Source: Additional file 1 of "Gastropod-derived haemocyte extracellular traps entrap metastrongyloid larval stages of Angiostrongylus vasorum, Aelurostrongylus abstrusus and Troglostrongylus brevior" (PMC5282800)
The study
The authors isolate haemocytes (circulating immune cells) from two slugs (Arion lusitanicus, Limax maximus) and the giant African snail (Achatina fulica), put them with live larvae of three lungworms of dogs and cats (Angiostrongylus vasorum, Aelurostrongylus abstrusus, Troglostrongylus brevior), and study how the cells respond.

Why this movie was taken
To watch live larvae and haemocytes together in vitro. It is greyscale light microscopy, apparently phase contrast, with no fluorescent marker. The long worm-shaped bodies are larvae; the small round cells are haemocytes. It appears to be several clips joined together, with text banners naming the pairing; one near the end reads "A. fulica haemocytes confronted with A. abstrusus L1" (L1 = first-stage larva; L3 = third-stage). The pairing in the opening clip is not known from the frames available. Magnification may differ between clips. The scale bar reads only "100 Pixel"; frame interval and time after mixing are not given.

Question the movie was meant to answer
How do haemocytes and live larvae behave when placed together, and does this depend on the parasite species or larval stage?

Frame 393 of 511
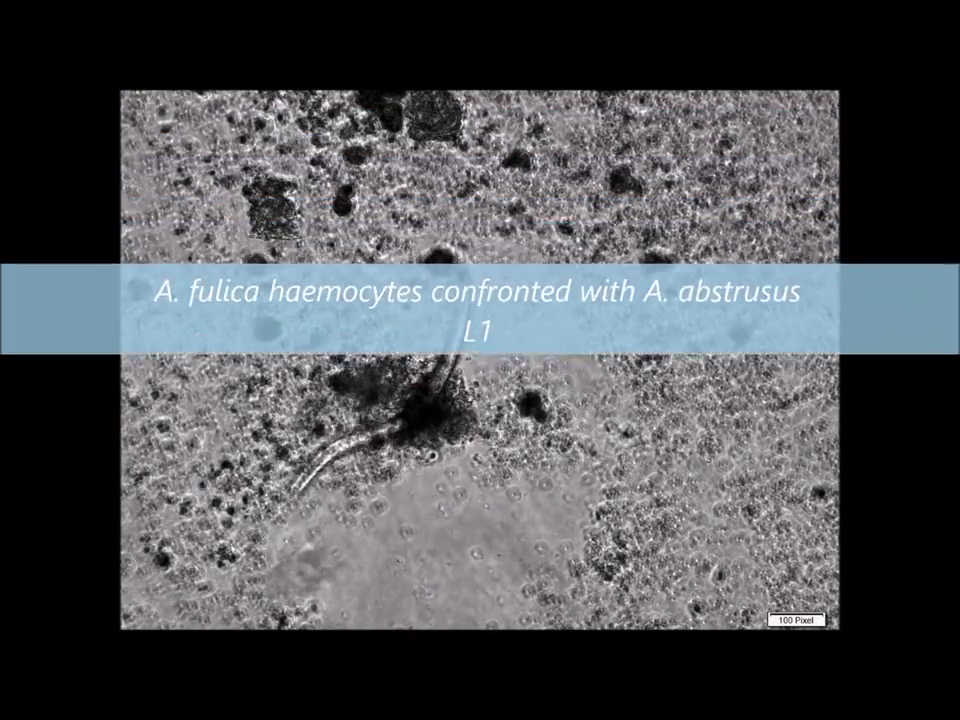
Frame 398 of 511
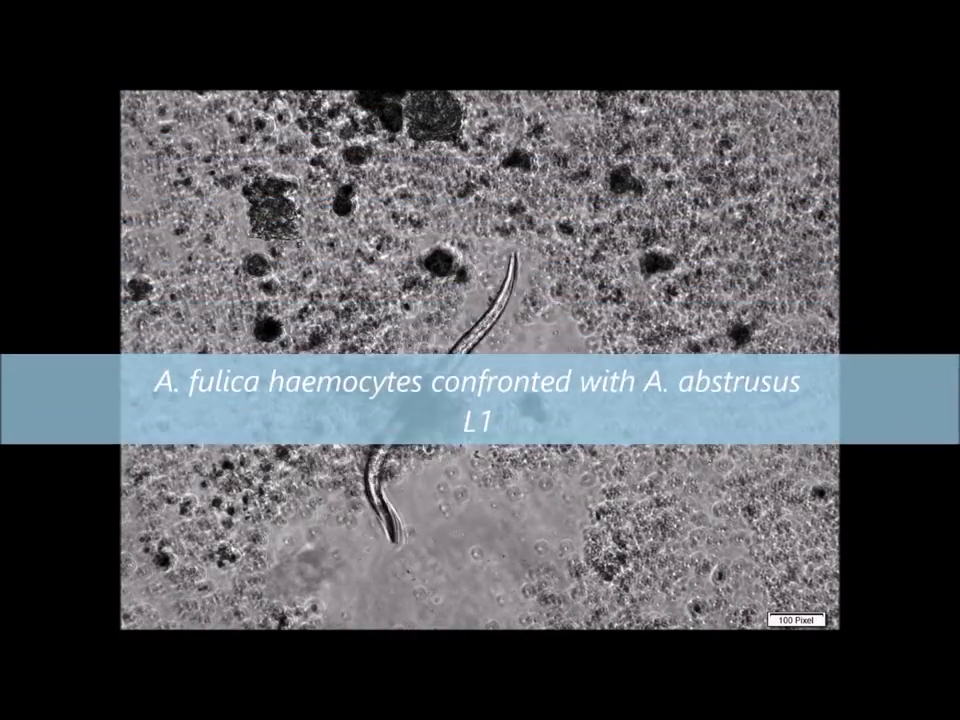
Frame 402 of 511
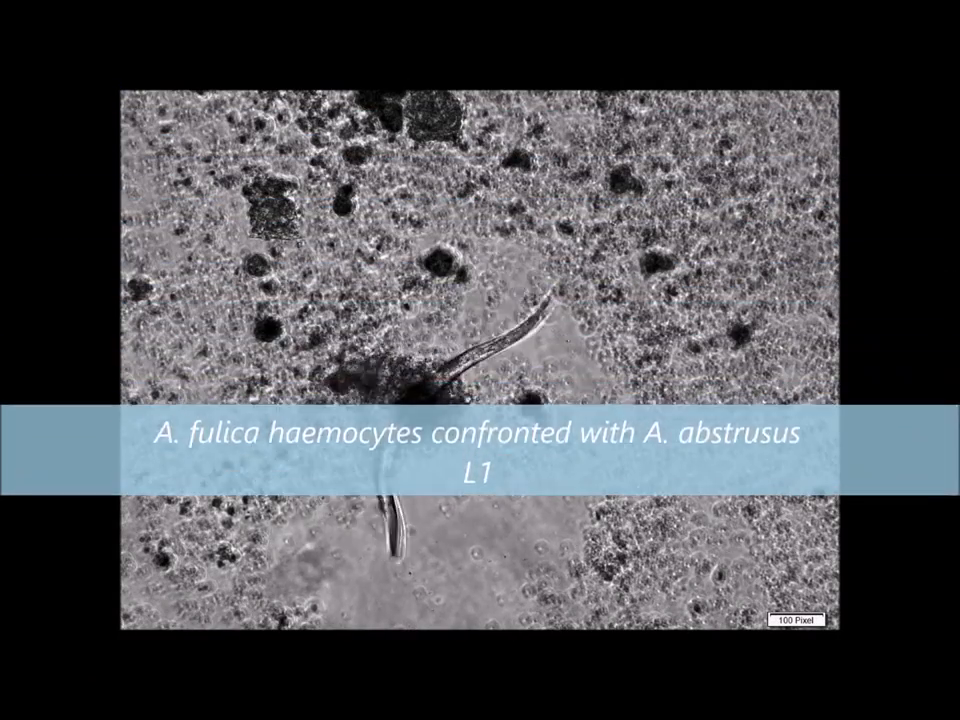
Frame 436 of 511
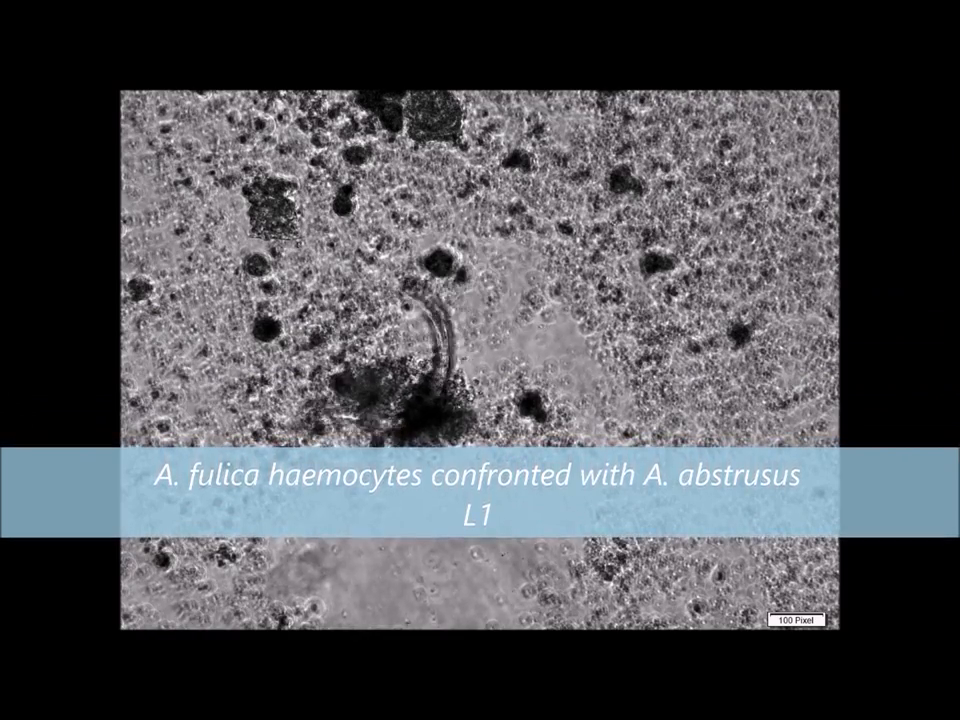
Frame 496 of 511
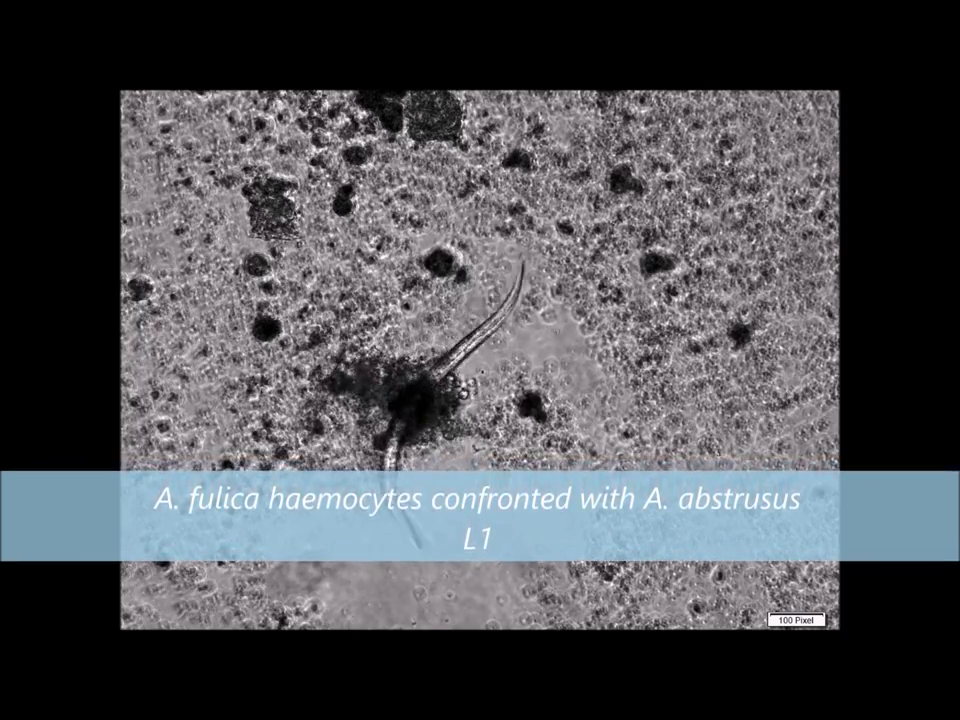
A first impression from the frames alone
A mid-body aggregate moves with the worm but stretches away from a fixed lobe, so the larva looks tethered and not immobilised. Seen: both ends keep thrashing while the middle never leaves the aggregate. The dark core rocks with the strokes, and the paler lobe beside it and the neighbouring clumps stay near their places. The gap between core and lobe opens and closes without tearing. Inference: the core adheres to the cuticle, the lobe to the glass or other cells, and a compliant link joins them. That would be a viscoelastic leash and not a closed capsule. Cell identity and the nature of the link are unproven because nothing is stained.

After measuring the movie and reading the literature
Worm thrashes while clump holds its middle
In one filmed lungworm larva, a clump of unstained material (presumably snail blood cells) around the mid-body was dragged 10-20 pixels to and fro in all five thrashing strokes while nearby clumps stayed still, and the side lobe said to be fixed was dragged along too.

What is untested comes first. Nothing here is stained, so the make-up of the clump, what it sticks to, and whether extracellular DNA holds it cannot be known from this file. The evidence is one larva over five strokes.

Lungworm larvae must develop inside a slug or snail, where blood cells (haemocytes) attack them. In the last clip an A. abstrusus first-stage larva, among Achatina fulica haemocytes, beats with both ends while its middle stays in a dark clump.

The rocking is real. Two separate clumps and two background patches move half a pixel or less, while the core swings 10-20 px in five of five strokes, following the upper body (rho 0.85; background 0.04). The clip is not looped. Three of three lawn patches near the sweeping tail stay put, so passive rocking of loose material is unlikely. In seven traceable frames the tip lies 151-156 px from a fixed pivot, which gives no sign of large sliding but is a thin test.

Two parts of the first reading fail or weaken. The lobe is not a fixed post: it is dragged with the core in five of five strokes. The gap mainly closes as the core is driven into it. And the elastic return is less exact than it first looked. Frames chosen because the core looked alike gave return within 1 px, but that is circular. Chosen by arm angle alone, the core edge varies by 3.6 to 9.4 px on the outward swing and lies elsewhere on the way back. The core edge moves slightly ahead of the arm, not behind it, and the tail is hidden by the banner. So neither an elastic nor a viscoelastic link is shown; the worm's repeating stroke could do the returning.

The best account is that a cell aggregate grips this larva's mid-body and is itself loosely held, restraining it without stopping the beat (about 75%).

The paper already says most of this. It defines an 'anchor-like effect' and cites this movie for larvae that moved vigorously yet seemed entrapped; Fig. 2c shows a similar clump on the same parasite with slug cells. Its staining does not cover this pairing. The 2015 Haemonchus paper reports the same anchor with neutrophils. What remains is a caution: the paper speaks of 'tight immobilization' and counts contact with two cells as entrapment, while this one larva is held and still beating.

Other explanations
(a) The worm's own repeating stroke returns the attached clump, with no spring in the link: about 50% as a contributor, not excluded; the movement of the core edge ahead of the arm and the stroke-direction difference fit a clump driven by the body, including the hidden tail.
(b) Fixed lobe plus stretching strand, as first written: 5-10%; lobe moves in 5 of 5 strokes.
(c) Body slides through a stationary plug: <5%; the core is not stationary. Small sliding within a moving core is not excluded (only 7 frames).
(d) Passive rocking of loose cells or fluid drag: <5% for the core, about 10% for the lobe; 3 of 3 lawn patches still.
(e) Drift, focus or splice artefact: <3% for core motion; tilt and shadow do affect the lobe numbers.
(f) Aggregate formed before contact, or is debris: not excluded. 4 of 5 cell-only controls lacked aggregates and 1 had them occasionally.

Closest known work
Nearest: PMC5282800 (opened), the same movie and the same anchor-like entrapment of vigorously moving larvae; no mechanics, and it stresses capture at one end and immobilization. 
PMC4661960 (opened, passages): bovine PMN and Haemonchus contortus L3, aggregated NETs with fine NETs as an anchor reducing forward motility, no killing by NETs, two movies; different host and parasite; no recoil measure in the passages read. 
PMC13405181 (opened, passages): Lissachatina (Achatina) fulica haemocytes with A. vasorum L1 form clusters and InEPT-like structures even without direct contact; no tether mechanics in the passages read. 
PMC8406770 and PMC8230032: search results only, not opened. 
Left as new: only the measured core and lobe movement in one larva.

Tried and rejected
Looping (rejected). Rigid registration with rotation: core solution hit the search limit, angles not used. Centreline tracing: failed in many frames. Return at 'matched posture' chosen by core likeness: circular, replaced by matching on arm angle, which weakens the recoil. Progressive loosening: lobe excursion grew 1.3 to 6.4 px with one template, but others jump, saturate or stay near 1 px; not claimed. Gap intensity against arm angle: weak (rho 0.36). Delay of core behind arm: not found; core edge leads by 2-3 frames, core patch 0. L3 flank clump: match lost, not used.

